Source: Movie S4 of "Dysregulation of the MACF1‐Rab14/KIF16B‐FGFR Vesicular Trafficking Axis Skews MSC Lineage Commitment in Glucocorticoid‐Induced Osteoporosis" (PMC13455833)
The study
The authors treat mice and cultured mesenchymal cells with the glucocorticoid dexamethasone (Dex), alter levels of the cytoskeletal linker MACF1, and examine bone and fat differentiation and the transport of FGF receptors inside cells.

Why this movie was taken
It belongs to a pair (Movies S3 and S4) comparing FGFR1 vesicles in untreated and Dex-treated C3H10T1/2 mouse cells. From the numbering this is probably the Dex-treated one, but no label confirms it. Red is most likely mCherry-FGFR1; the paper does not say what the green filamentous signal is. The figure legend gives spinning-disc confocal imaging at 1 frame per 10 s after 20 ng/mL FGF2 (the methods name a laser scanning confocal); the file repeats frames, with about 22 distinct ones. Single panel, no clock. Drawn marks, per the legend: white and yellow circles, FGFR1-positive vesicles; white arrowhead, a reference point; yellow arrow, direction of vesicle trafficking. Scale bar 25 µm (seen in the first frame).

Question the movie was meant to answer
How, if at all, do FGFR1-positive vesicles move in these cells, in which direction and how far?

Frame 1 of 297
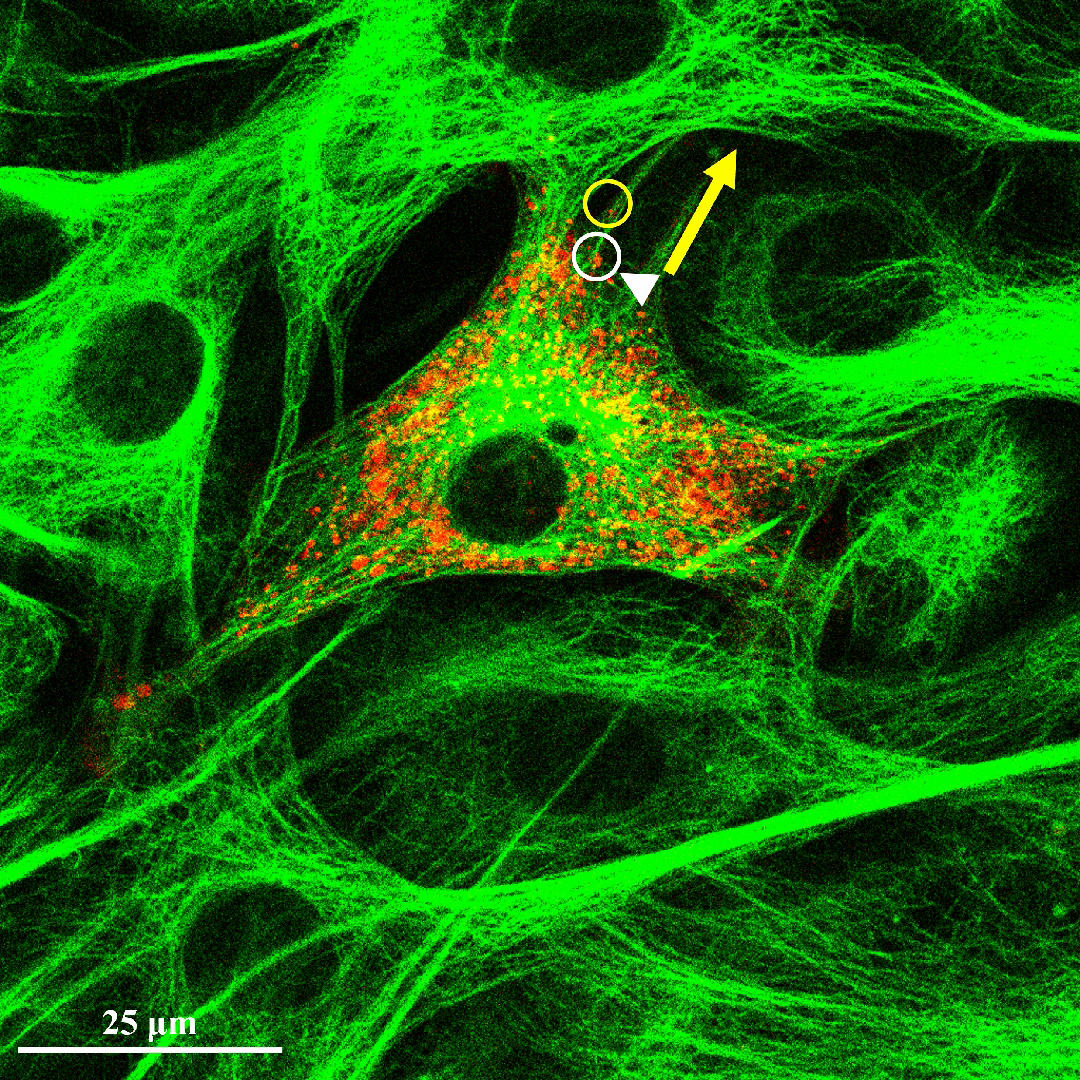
A single mesenchymal cell carries abundant FGFR1 in vesicles, while its neighbours show almost none, as expected if only some cells took up the mCherry-FGFR1 construct. FGFR1 is a surface receptor. In other cells, FGF2 binding drives its endocytosis, after which endosomes either recycle it or send it to lysosomes, while newly made receptor travels outward from the Golgi. Motors haul such carriers along microtubules, generally kinesins outward and dynein toward the centrosome. The filaments here are probably microtubules: they converge on a dense hub beside the nucleus, resembling an organizing centre, and fan into the processes. MACF1 links microtubules to actin, so losing it, or giving dexamethasone, could disturb these tracks. The movie tests whether receptor vesicles still travel, and which way.

At this moment the receptor pool is mostly internal: hundreds of puncta crowd around the nucleus and hub, thinning along the tapering processes, with two larger bodies near the far tip of one. Overexpression may inflate this load. The circled vesicles sit where filaments leave the cell body for a process, and the authors' arrow marks travel outward, away from the nucleus. One frame cannot show motion, nor tell endocytosed receptor from outbound receptor.

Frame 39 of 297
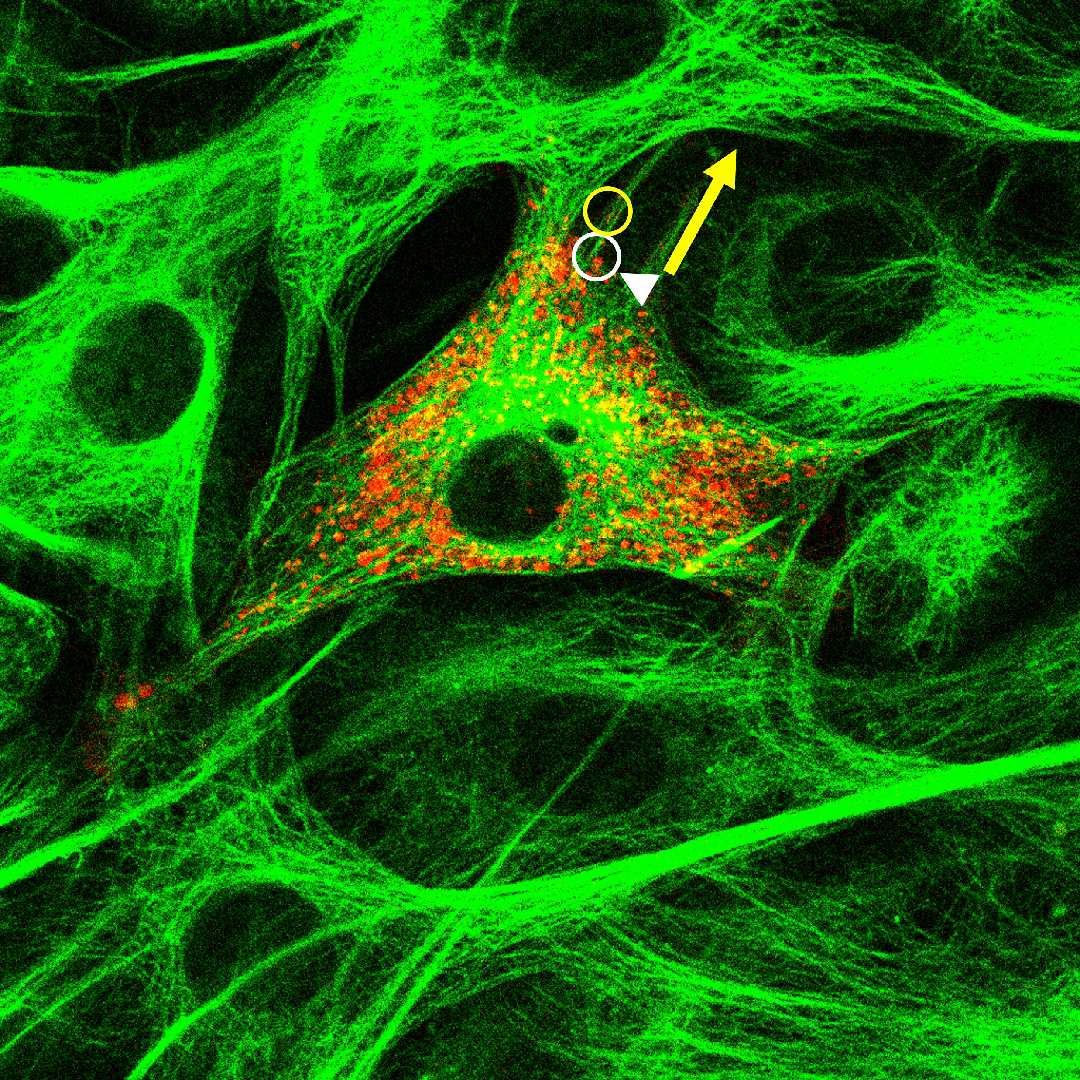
The FGFR1 vesicles are mostly shuffling locally, and the cell sends no clear cargo outward in this interval, which probably spans only one 10 s step. Puncta around the nucleus and hub have rearranged, but in such a crowd they cannot be matched one to one. The two larger bodies near the far process tip stay put, as does the white-circled vesicle. The faint, elongated signal at the yellow circle sits on a filament; the authors' circle has slipped roughly 0.7 µm back toward the cell body, against their arrow, too little to establish a reversal.

The filament hub and array barely change, so any transport is happening on standing tracks. Motors in other cells commonly carry vesicles at about 0.5 to 1 µm/s, so a sustained run would cover 5 to 10 µm in 10 s. The circled vesicles are therefore probably paused, tethered or switching between opposing motors, though brief back-and-forth runs would be missed. One step cannot assign this to dexamethasone.

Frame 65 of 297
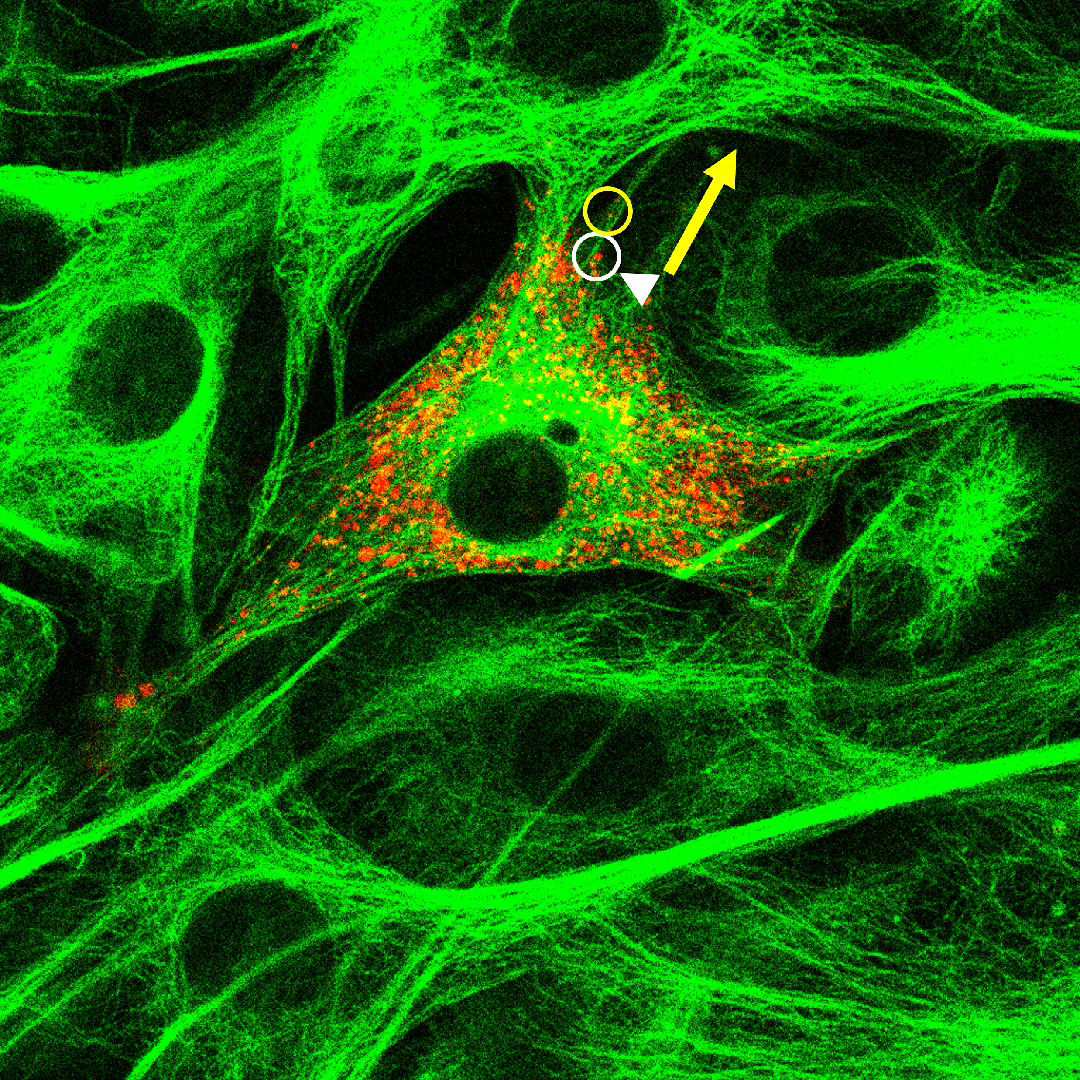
The cell still holds its FGFR1 vesicles in place rather than exporting them: over what is probably two 10 s steps, the white-circled vesicle stays beside its reference point, the faint yellow-circled signal remains on its filament, and neither advances appreciably along the authors' arrow. The backward slip noted earlier does not continue, so it looks more like jitter than inward, dynein-driven transport. Persistent position on an intact track fits tethering or balanced opposing motors, though short excursions between frames would be missed.

In the crowded cytoplasm, puncta reshuffle locally and look sparser by the end. I would not read this as receptor degradation or recycling, because the receptor channel dims at the same time over neighbouring cells that carry no receptor puncta, while the filaments keep their brightness and pattern; a field-wide dip in that channel explains it better. The perinuclear hub and the large bodies near the far process tip persist, so the overall receptor distribution is stable. Whether dexamethasone causes this limited movement needs the paired movie.

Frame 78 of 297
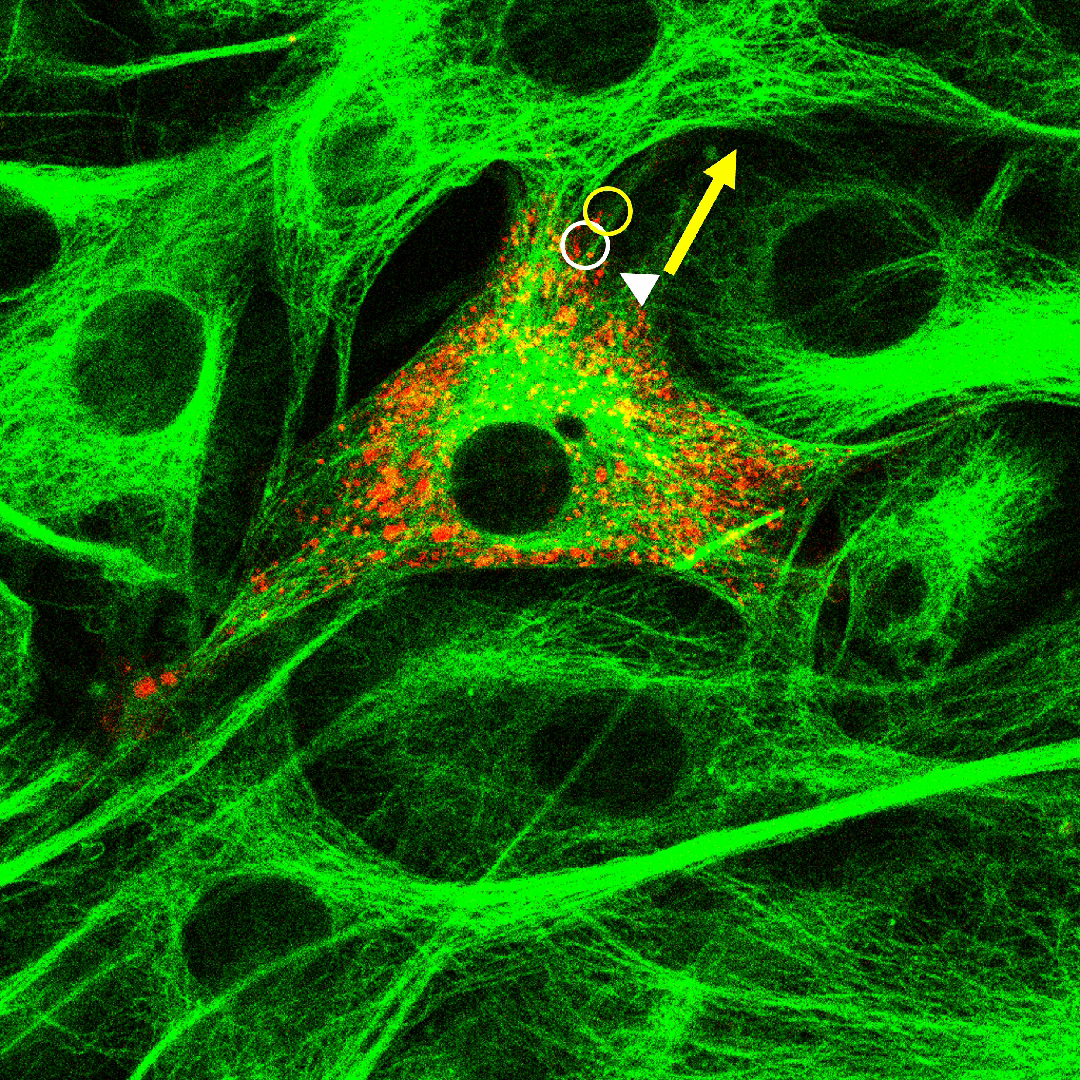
The whole cell layer is abruptly rearranged, and this cell's FGFR1 vesicles are carried along. The filament meshes of many cells change more in this one step than in all the earlier steps together, which is too much, in too many cells, for an ordinary 10 s of behaviour. Probably recording was interrupted here, perhaps for minutes and with some refocusing, so no speed can be read across the step.

The two large receptor-rich bodies in the far process lie about 2.3 µm nearer the cell body, having moved nearly in step, and the nucleus lies about 0.9 µm from its earlier place. Two neighbouring nuclei have also moved, one about as far as this nucleus, while another barely has; simple stage drift would shift them all alike. Slow creep and deformation of the adhering layer during the gap fits best; actomyosin tension could drive it, but nothing here reports tension.

The white circle now sits about 1.5 µm away, mostly sideways, with only about 0.4 µm along the authors' arrow, less than the nucleus itself moved that way. Vesicles cannot be matched with confidence across the gap, so this is not evidence of motor-driven progress. The yellow circle does not move. Receptor brightness has recovered over the whole field, which argues against receptor loss earlier.

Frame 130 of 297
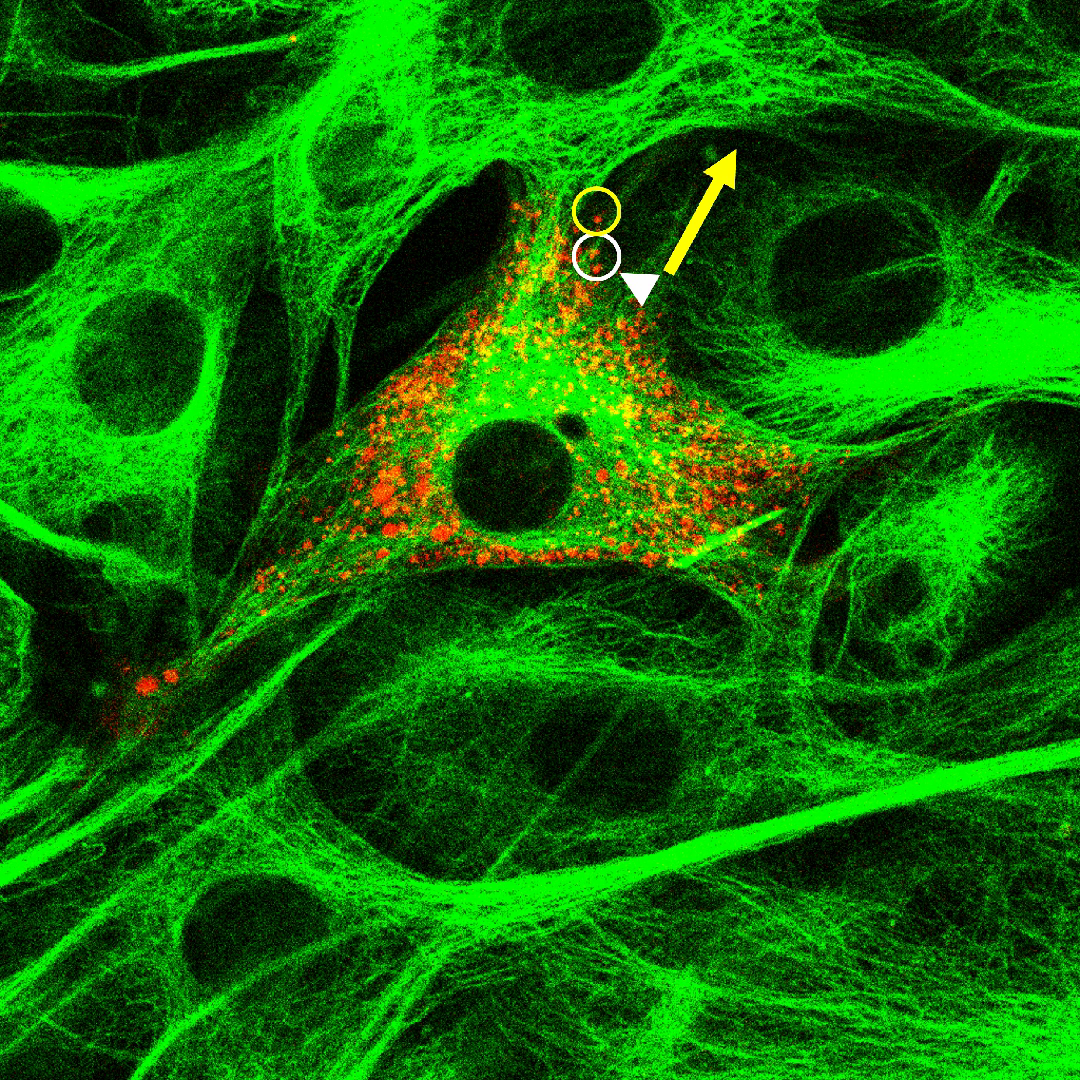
The cell is calm again, and the vesicles in and near the circles stay almost where they were. Successive images over what are probably three 10 s steps closely resemble one another, unlike the abrupt change before, which supports a break in recording there. The large distal bodies creep only about 0.2 to 0.3 µm farther toward the cell body.

Both circles jump in the first step, but the vesicles do not jump with them. The punctum now inside the lower part of the white circle was already at that place, outside the circle, before the jump, and the punctum the white circle left behind hardly moves. The bright punctum now in the yellow circle likewise lay at that circle's edge already. The marks were probably recentred on other vesicles, so their sideways shifts are not transport. Once marked, each of these puncta moves about 0.3 to 0.5 µm at most, as expected of cargo that is paused, tethered or held between opposing motors.

The filament hub and tracks persist, so lost tracks do not explain the stalling. Weak motor engagement or tethering remains possible; dexamethasone's role is untested here.

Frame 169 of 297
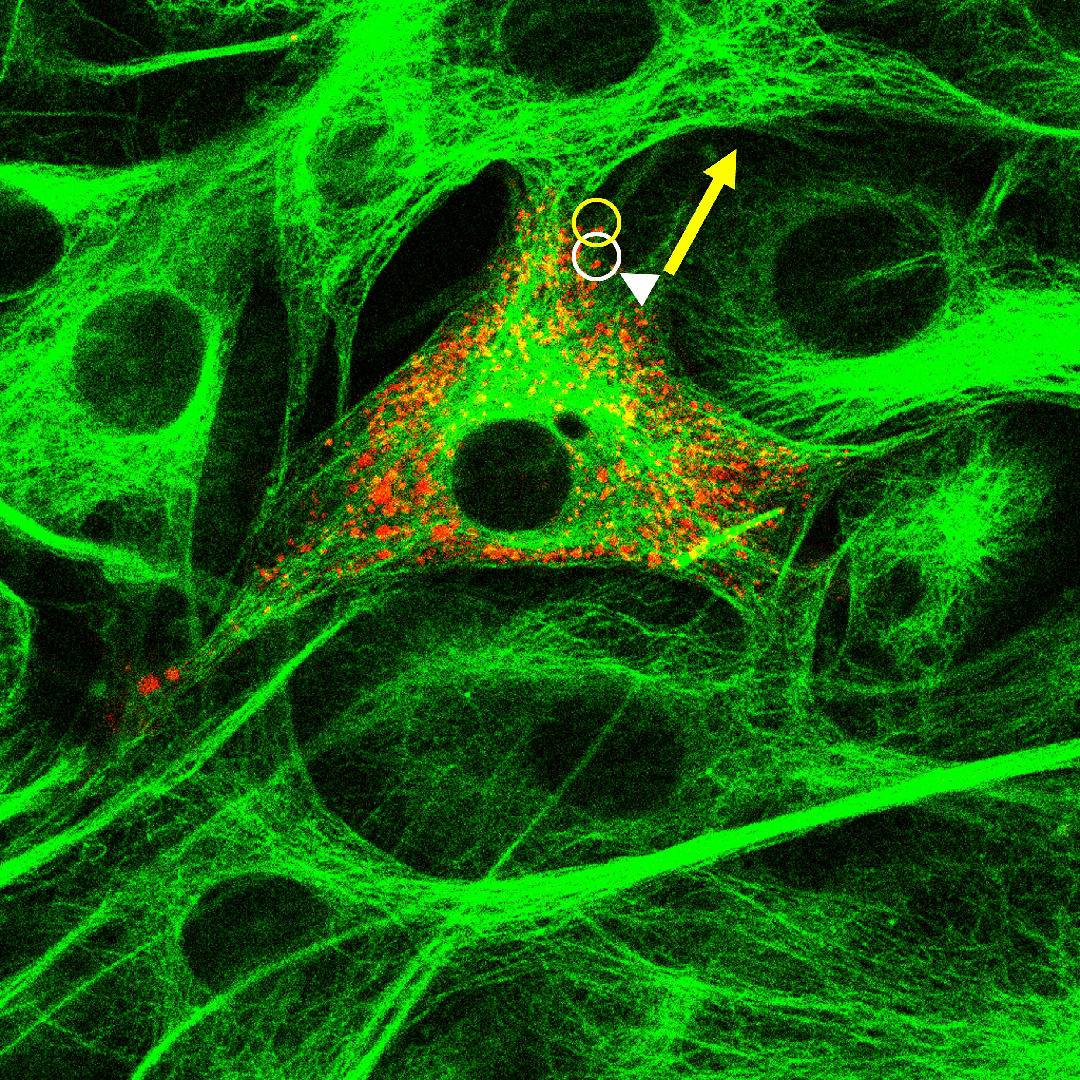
A marked FGFR1 vesicle begins to move, and it goes toward the cell body, against the authors' arrow. Over probably three 10 s steps, the bright yellow-circled punctum creeps inward slightly in the first two, then moves about 0.6 µm in the last, about 0.9 µm in all. It stays bright and separate enough to follow, so this is probably one vesicle; the circle follows it only at the end, which makes the movement look more abrupt than it is. The white-circled vesicle wobbles within its circle by up to about 0.8 µm without net travel.

The nucleus barely moves, and the distal bodies creep only about a quarter of a micrometre, so whole-cell movement does not explain the inward shift. A slow or interrupted dynein-driven movement, slippage from a kinesin, or recoil of a flexible track could. At well under 0.1 µm/s on average, it is far slower than a freely running motor, which fits cargo that pauses often or is held by opposing motors. The hub and main tracks persist, and the perinuclear vesicles keep their overall distribution, so the receptor pool is not being redistributed on this timescale.

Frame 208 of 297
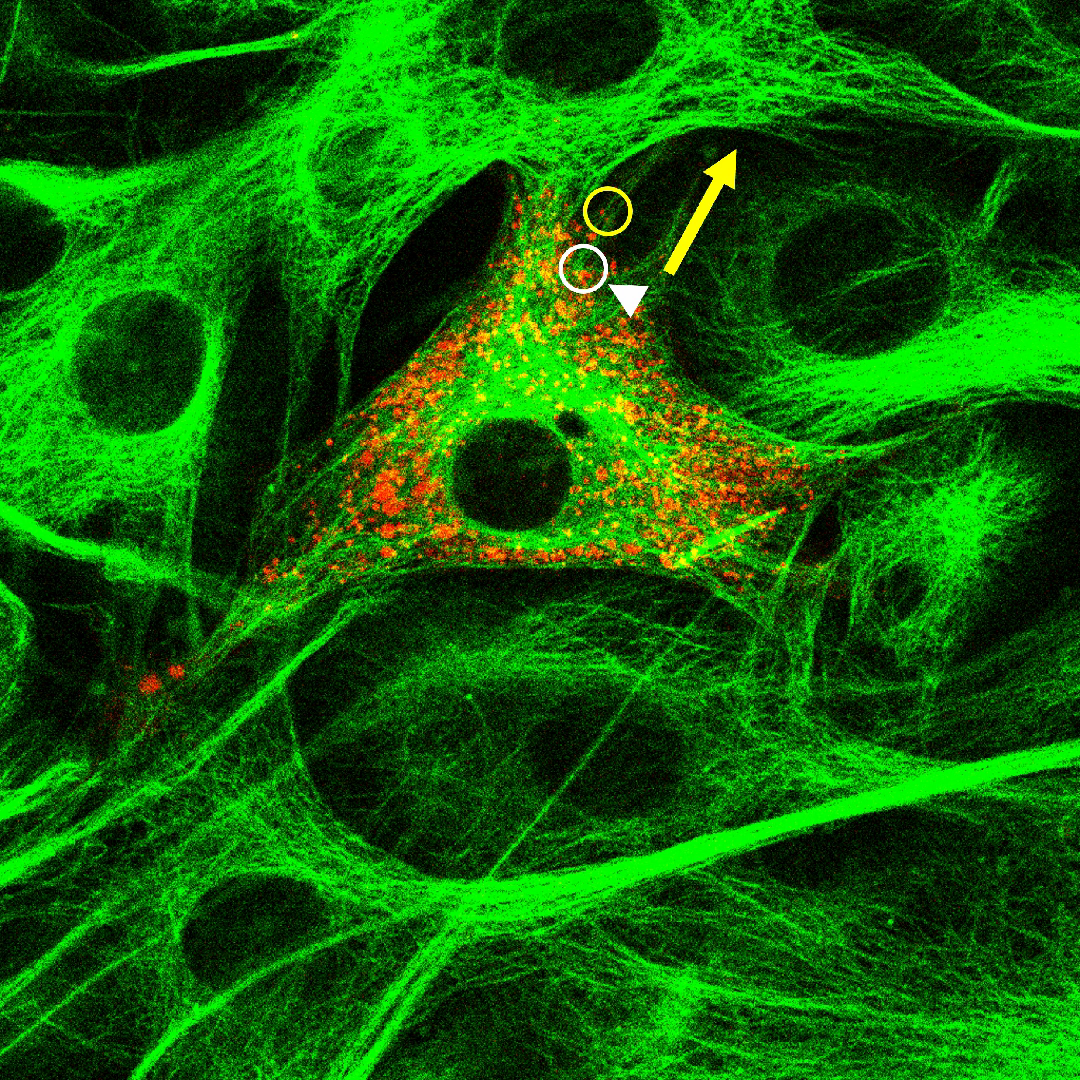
Two FGFR1 vesicles at the yellow-marked site part company, one going inward and one outward. Over probably three 10 s steps, the bright vesicle marked until now continues toward the cell body by about 1.1 µm. A fainter punctum that becomes visible beside it in the first step lies about 1.3 µm farther out along the authors' arrow in the next, then stops. The yellow circle transfers to this fainter one, so the mark's jump joins two vesicles; the outward hop is likely because its brightness matches in both images, but it rests on a single step.

Opposite movements side by side cannot come from cell contraction, and the nucleus holds still. Brief dynein- and kinesin-driven moves on neighbouring tracks are the likeliest cause. Nearer the cell margin, an unmarked punctum appears beside the base of the arrow on another filament; it may have come from a punctum about 2.5 µm behind it in the previous image, but that link is uncertain.

The white circle shifts back toward the cell body into a crowd where its vesicle cannot be followed, and the white arrowhead shifts back too, so it is not a fixed reference. The perinuclear vesicle pool and filament hub remain stable, showing no bulk export.

